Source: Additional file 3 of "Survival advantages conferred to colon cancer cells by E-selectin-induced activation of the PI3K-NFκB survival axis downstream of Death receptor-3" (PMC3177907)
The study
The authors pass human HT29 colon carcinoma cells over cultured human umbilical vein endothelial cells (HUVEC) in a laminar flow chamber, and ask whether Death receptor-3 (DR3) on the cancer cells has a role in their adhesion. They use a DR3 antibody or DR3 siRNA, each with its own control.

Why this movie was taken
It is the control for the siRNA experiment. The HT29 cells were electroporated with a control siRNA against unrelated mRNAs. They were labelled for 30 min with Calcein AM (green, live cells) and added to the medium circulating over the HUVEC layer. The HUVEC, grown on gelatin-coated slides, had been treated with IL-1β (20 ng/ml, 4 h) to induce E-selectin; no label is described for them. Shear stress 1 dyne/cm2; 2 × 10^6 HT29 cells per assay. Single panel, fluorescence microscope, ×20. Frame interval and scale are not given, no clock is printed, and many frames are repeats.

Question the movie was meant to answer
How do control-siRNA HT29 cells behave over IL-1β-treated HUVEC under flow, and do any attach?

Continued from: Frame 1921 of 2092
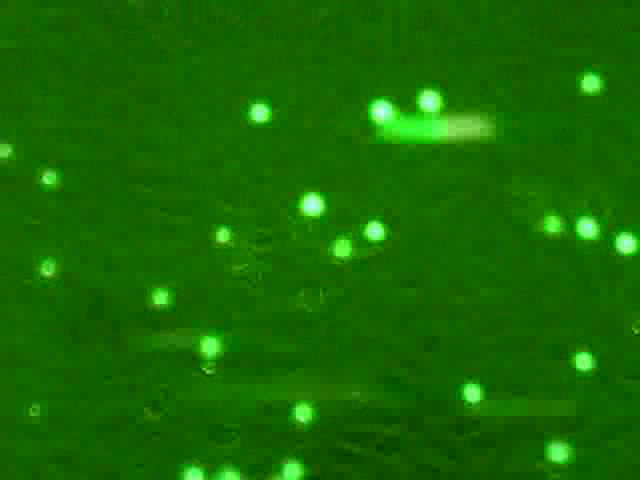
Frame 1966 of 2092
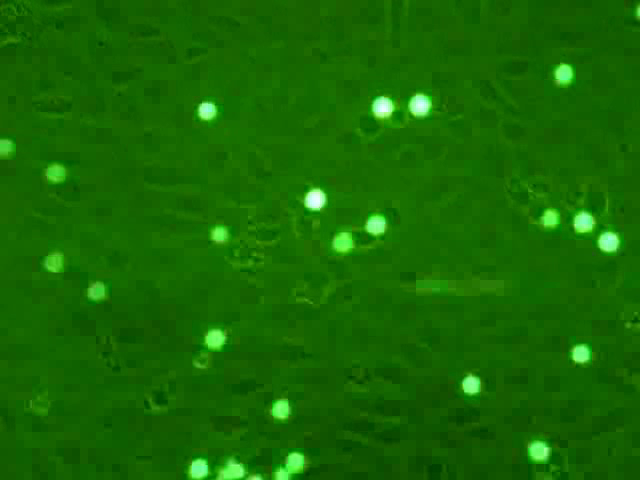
HT29 cells on open endothelium are rolling at individual rates and several brake, which suggests bonds failing and reforming separately under each cell. The clearest roller moves about two and a half diameters further from the held cell it left, but it slows on the way and has almost stopped. A dimmer roller jumps downstream and then brakes with no neighbour in contact, and a third rolls about two diameters before it stops, earlier than the first. Because their stops come at different moments, separate bonds explain them better than a shared fall in flow, though a weaker current cannot be excluded. A triangular trio and most lone held cells stay put.

The cell upstream of that held cell resumes closing in, so its earlier near-stop was only a pause; a gap still remains. The streak that skimmed both has gone without visible capture or release, and a late streak shows continuing flow. After it the picture freezes, so stillness in the last dozen frames says nothing about arrest.

Refocusing sharpens the HUVEC outlines and fills in one ring-like body at the downstream edge, so defocus contributes to that appearance. One small dim body beside a held cell creeps downstream by about half its width, showing loose attachment, though its identity remains uncertain.

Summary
IL-1β-treated HUVEC act as inflamed endothelium, capturing HT29 cells from flow. In other work, E-selectin forms fast, short-lived bonds with sugar ligands on tumour cells; a cell probably rolls when bonds fail and re-form, and arrests when enough hold together. Here, HT29 cells occupied three states. About two-thirds of the bodies in the first field, including the big cluster's core, held from frame 1 to 1501. A minority crept in a stop-and-go way (251–1501), some braking on open endothelium and others pausing against held cells before slipping past. Free cells streaked by at about nine diameters in four frames, mostly uncaptured. From 1506 the view travelled across the monolayer, passing sparse endothelium (1556), many more attached cells (1681) and a crowded group (1816–1851). Cells also switched states: a free pair was caught and stopped on open endothelium (about 1613–1629), slow cells accelerated into free flow (about 1537–1549 and 1621–1633), and one broke away and was caught again (about 1713–1725). Held and rolling cells still coexisted until about 1953, after which the picture is frozen. HT29 stayed round, with no spreading visible.

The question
Yes: many control-siRNA HT29 cells attach to IL-1β-treated HUVEC under flow. Most attached cells stay arrested, a minority roll, and others pass without capture. The movie answers this descriptive question clearly. The same cells hold in frames 1, 251 and 1251 while others creep; streaks at 1556 and 1921 show that flow continues; and one arrest from free flow is seen directly. Later fields were watched only briefly, so lasting arrest there is less certain. Absolute rolling speeds and capture rates cannot be given without scale or frame interval. This movie alone does not test DR3 or E-selectin. Counted the same way, the paper's DR3-siRNA movie shows far fewer bright cells per view (about 2–18, against about 19–53 here) and its irrelevant-antibody control about 19–52, which fits a role for DR3, but these are single runs over different fields. In other work, an aptamer against E- and P-selectin cut HT29 adhesion to stimulated endothelium by 45% (PMC3974700); here, E-selectin blocking or untreated HUVEC would be needed.

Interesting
1. Held HT29 cells briefly brake rolling ones (751–1251). They could offer weak cell-to-cell adhesion or shelter from flow. I am confident of the pauses, but not the cause; cells also stop with no neighbour (1613–1629, 1713–1725). Compare stopping beside held cells, inert beads of equal size and open HUVEC, with and without blocking HT29 cell-to-cell adhesion.

2. Capture is patchy: sparse at 1556, crowded at 1816–1851, although HUVEC outlines look largely continuous. E-selectin may vary between endothelial cells, or delivery may be uneven. The patchiness is clear; its cause is a guess. Stain E-selectin after the run and map it against attached cells, then repeat with reversed flow.

3. Touching cells can differ in grip: a newcomer swung round its partner and left while the partner held (1123–1501), and a doublet pivoted around one member (1921). Ligand load or local endothelium may differ. I am fairly sure of the behaviour, from few cases. Track single cells with labelled E-selectin ligands or DR3, and test whether signal predicts holding time.

